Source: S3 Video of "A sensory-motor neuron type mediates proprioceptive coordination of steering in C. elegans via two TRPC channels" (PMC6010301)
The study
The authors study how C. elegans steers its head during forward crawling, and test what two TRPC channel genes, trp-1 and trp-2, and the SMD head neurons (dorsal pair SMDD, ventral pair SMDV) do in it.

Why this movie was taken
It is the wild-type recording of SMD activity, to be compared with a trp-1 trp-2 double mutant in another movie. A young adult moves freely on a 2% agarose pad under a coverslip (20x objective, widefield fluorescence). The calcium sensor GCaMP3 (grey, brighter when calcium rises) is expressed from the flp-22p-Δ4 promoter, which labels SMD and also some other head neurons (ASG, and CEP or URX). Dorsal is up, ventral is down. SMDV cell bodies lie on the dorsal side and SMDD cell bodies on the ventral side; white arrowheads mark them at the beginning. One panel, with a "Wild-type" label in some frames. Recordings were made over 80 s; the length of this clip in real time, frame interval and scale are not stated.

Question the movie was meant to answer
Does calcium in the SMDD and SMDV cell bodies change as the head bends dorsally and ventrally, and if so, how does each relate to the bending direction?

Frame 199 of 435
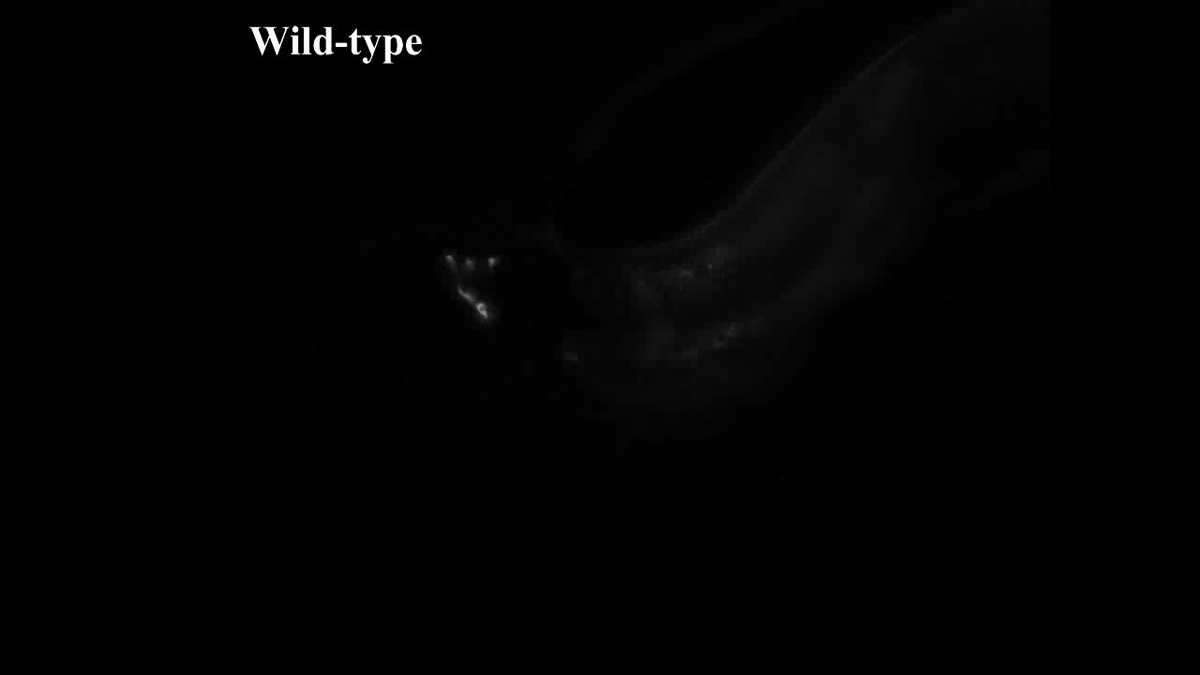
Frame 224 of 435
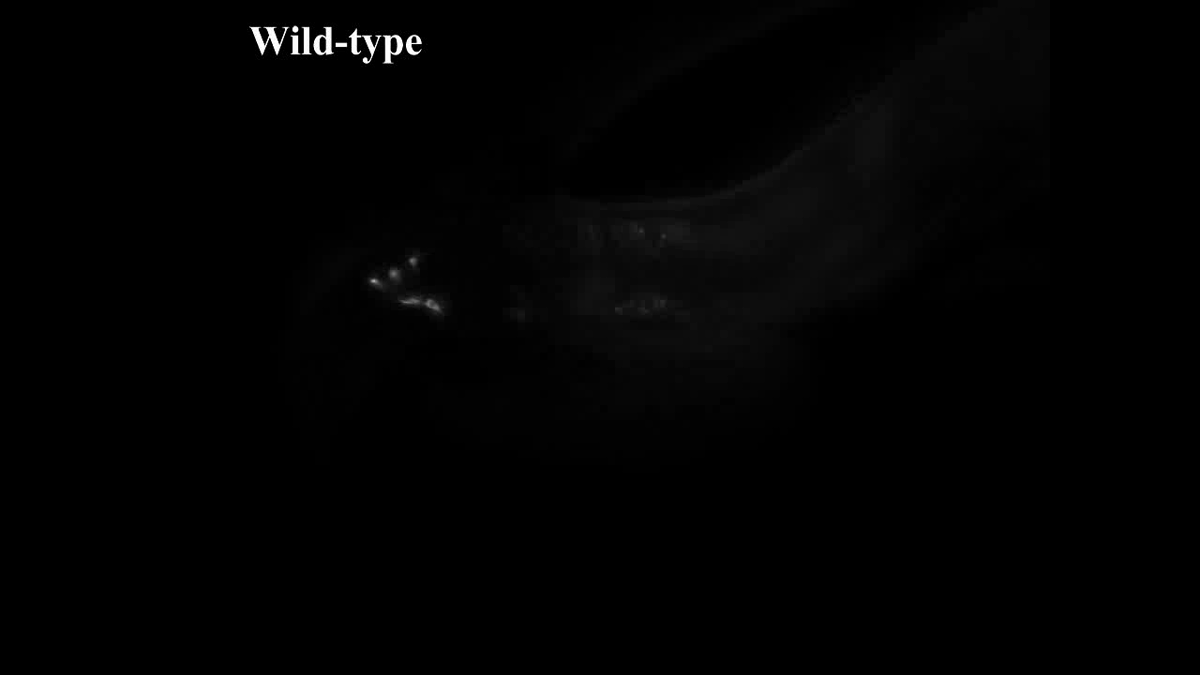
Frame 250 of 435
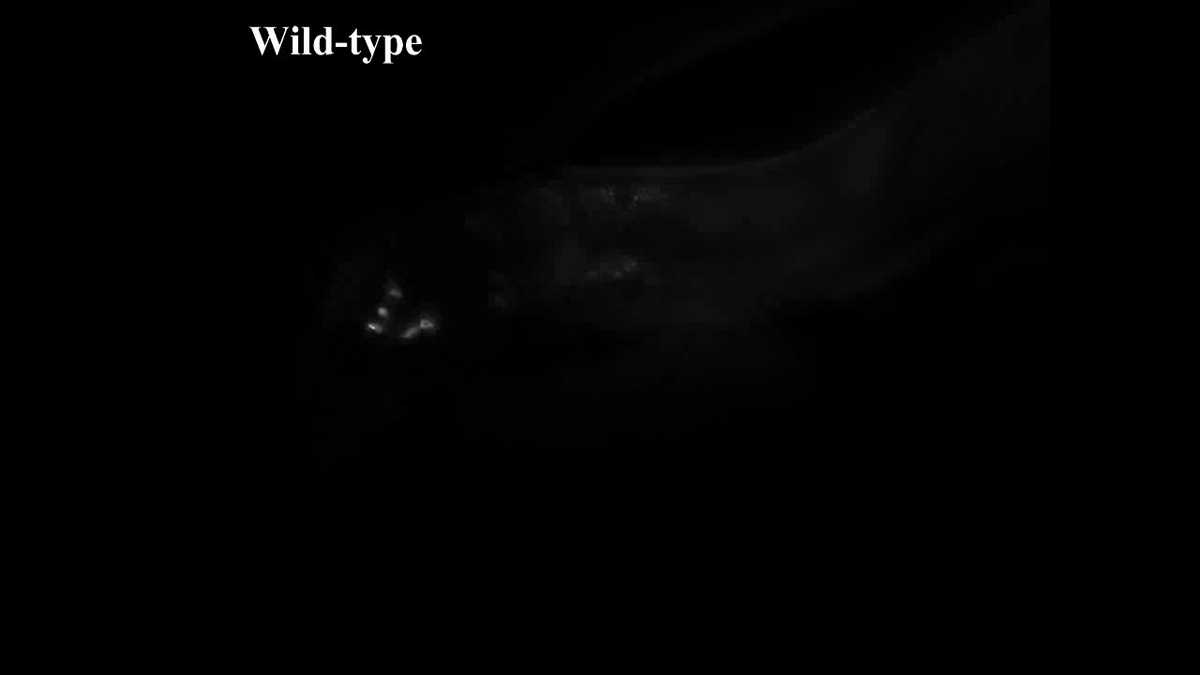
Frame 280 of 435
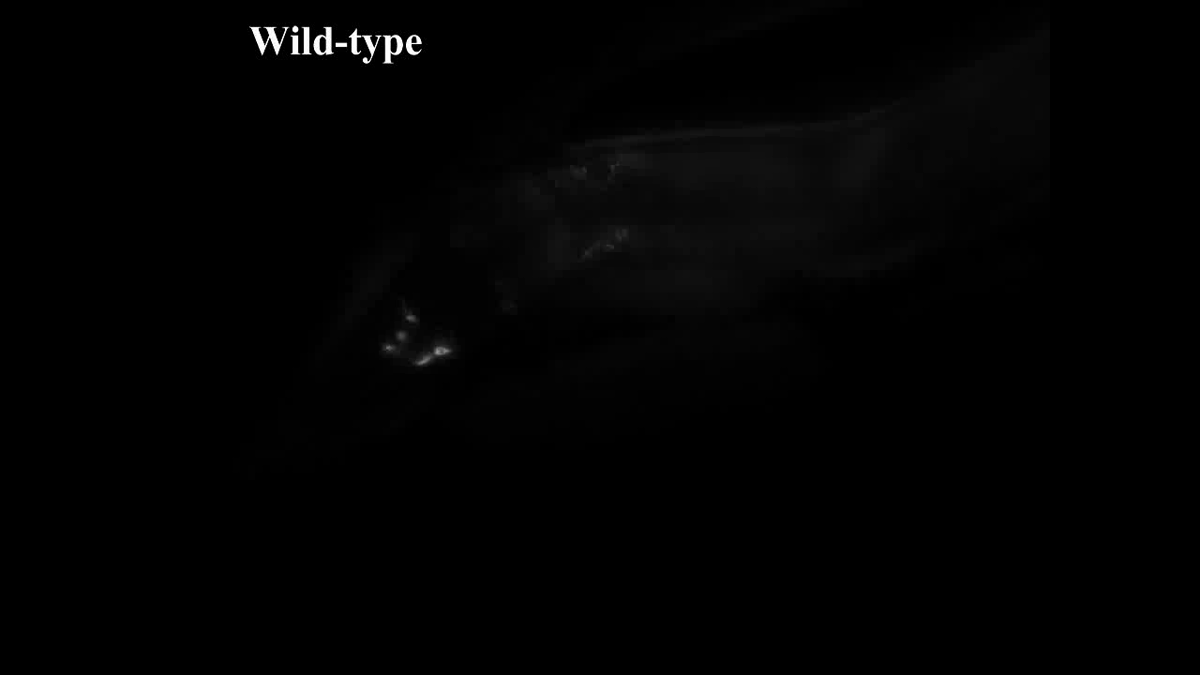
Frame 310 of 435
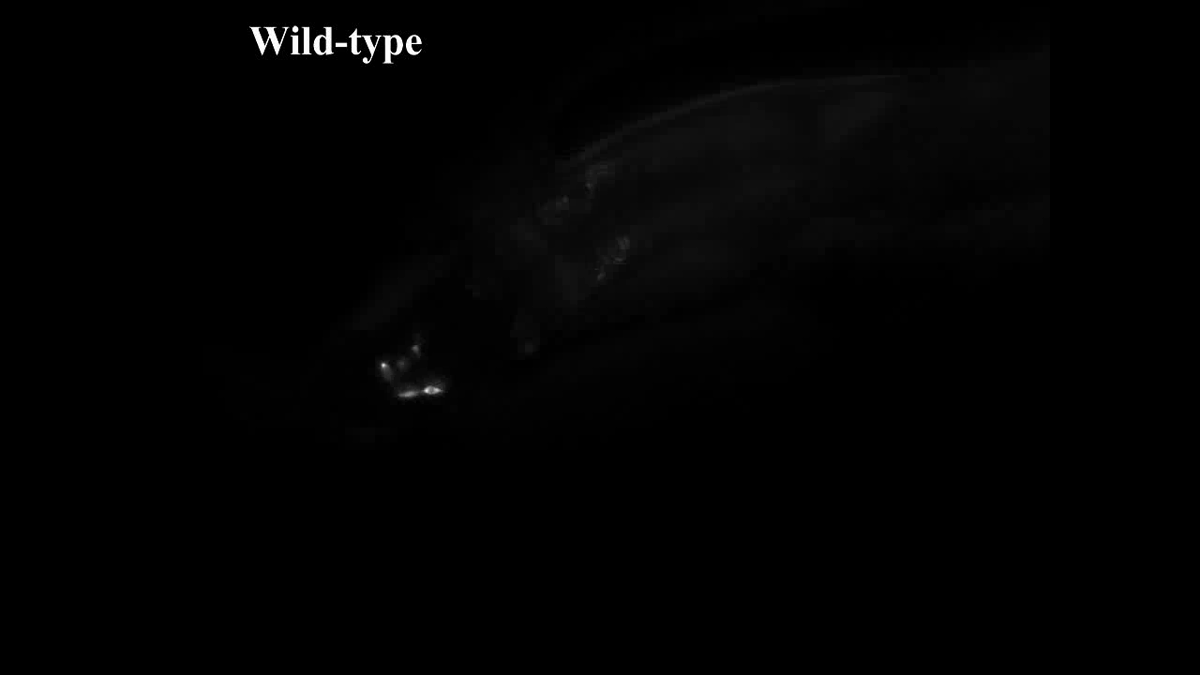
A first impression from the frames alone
The SMDV-to-SMDD switch begins while the head still points ventrally. Seen: SMDV slips back from about 242-250 and loses more than a quarter by 280, while SMDD gains about a quarter. The head rows hold their ventral orientation for most of that time and visibly turn dorsally only after about 280. The posterior dorsal neighbour is nearly level, so focus or lamp changes do not explain the opposite trends. Inference: GCaMP3 in a soma usually lags electrical activity, so the true lead may be longer. That fits a command that prepares the next bend. It also fits a response to curvature that stops rising, since head-to-trunk curvature eases over the same interval.

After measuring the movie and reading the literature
Steering-neuron switch starts as nose unbends
In the one event examined, two head-steering neurons begin to swap activity while a worm's head is still bent ventrally, but the barely visible nose starts swinging back at the same time, so the clip shows no clear head start for the neurons.

Limits first. This is one worm and one target event. The decisive tests, faster imaging and silencing SMDD, cannot be run here, and the sign of short lags depends on how bending is measured.

The first reader saw SMDV hand over to SMDD while the head still pointed ventrally. The calcium part is right. Between frames 242 and 280 SMDV loses 35% and SMDD gains 24%, after turning points at frames 240 and 239. The control neighbour falls 11%, and the opposite trends survive dividing by it.

The posture part is incomplete. The reader used the row of glowing cell bodies, which does hold its direction to about frame 280. The nose ahead is nearly black at normal display. With gain raised, it is most bent relative to the neck at frame 239 and most ventral in the image at 244. The bend then falls from 62 degrees to 25 by frame 266, reaching zero at 286. In this event the switch starts as the nose starts to unbend, within about 0.2 s.

Does calcium follow or lead? Against nose-to-neck bend it follows by 0.05 to 0.60 s in every variant tried, with r=0.97 in the main version. At half-change, calcium is later in 4 of 6 comparisons across three measurable transitions, tied in one, and earlier in one. That exception is SMDV in the target event, by 0.7 s, while SMDD there is 0.9 s late. Against absolute image direction calcium leads, by up to 1.8 s for the cell-body row. I judge that a poorer measure because it includes the body's travel, but it counts against a firm sign.

In the trp-1 trp-2 movie, in one transition (frames 85 to 138), SMDV falls 193 to 125 and SMDD 151 to 47 as the bend goes from 49 to -10 degrees. Both fall, as the paper reports, so the measurement can show a different pattern.

The source paper appears to plot this very clip. In Fig 2B and S9 the SMDV peak and SMDD trough near 11 s lie at maximal ventral bend, with dorsal bending from about 13.3 s. Its ten-animal correlation, with head position as input, has extrema slightly right of zero, which I read as calcium following. Fig 4F shows bends imposed on paralysed worms activating the matching SMD cells. Kaplan et al. find antagonistic SMD activity in immobilised worms, so a central contribution is not excluded.

Best account: SMD balance follows head-on-neck bend as it grows and eases. What is seen is coincident onset; cause and mechanism are untested. The practical caution is that a cell-body row is a poor stand-in for head bend in dim clips.

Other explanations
(1) Anticipatory command that begins before the head unbends. For: SMDV half-fall leads in 1 of 3 measured transitions; the absolute-direction lags; GCaMP3 delay can hide a short lead; Kaplan et al. see antagonistic SMD activity in immobilised worms. Against: onset coincides with nose unbending in the target event; calcium is later in 4 of 6 half-change comparisons and SMDD is 0.9 s late in the target event; nose-to-neck lag positive in every variant; the authors' n=10 lag sign. Probability 0.12; needed tests (faster imaging, silencing) cannot be run.
(2) Proprioceptive response specifically. For: in paralysed unc-54 worms, imposed dorsal bending turned on SMDD and ventral bending SMDV in most of 30 (Fig 4F); unc-13 and unc-31 keep the correlation (Fig 4E). This is one mechanism inside the best explanation and is untested in this movie.
(3) Focus, lamp, bleaching or ROI spill. Against: opposite trends persist after neighbour division; the published trace has the same shape; the mutant differs. Probability 0.05.
(4) Response to bend rate, not angle. Correlation at zero lag is -0.13 and -0.07, best at 1.75-3 s. Probability 0.05.

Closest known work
PMC6010301 (source, opened): same trace plotted, with population lag; only the comment on early onset is missing.
PMC7014571 (Kaplan 2020, opened in passages): SMDD peaks in dorsal and SMDV in ventral bends during forward movement; antagonism also in immobilised worms. Differs by showing intrinsic activity; no onset-lead value in the passages read.
PMC8560089 (Ji 2021, opened in passages): model in which a threshold on curvature plus its rate flips muscle moment. No SMD recording in the passages read.
PMC4854516 (Shen 2016, opened in passages): RME calcium tracks head bending; same correlation method; different neuron.
PMC6325537 (abstract only): RIA encodes head orientation and connects reciprocally with head motor neurons.
Left as new: nothing established.

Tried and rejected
Soma-row direction as head bend: it turns later than the nose. Absolute image direction: gives calcium leads, reported but judged a poorer bend measure. First nose segmentation failed (16), redone (17). First lag scan invalid because the last two frames were blank, redone (20, 26). Trunk principal axis unstable (17). Bend rate as driver (26). Nose in cycle 1: outline merges with background glow at several frames; by eye it points down-right (ventral) at 61, straight down at 91 and toward dorsal at 109-117 while SMDV falls (half-fall frame 89), but no angle was measured. S9 could not be digitised. In the mutant, bend sign at frames 55-62 was not independently checked; only frames 85-138 are used.

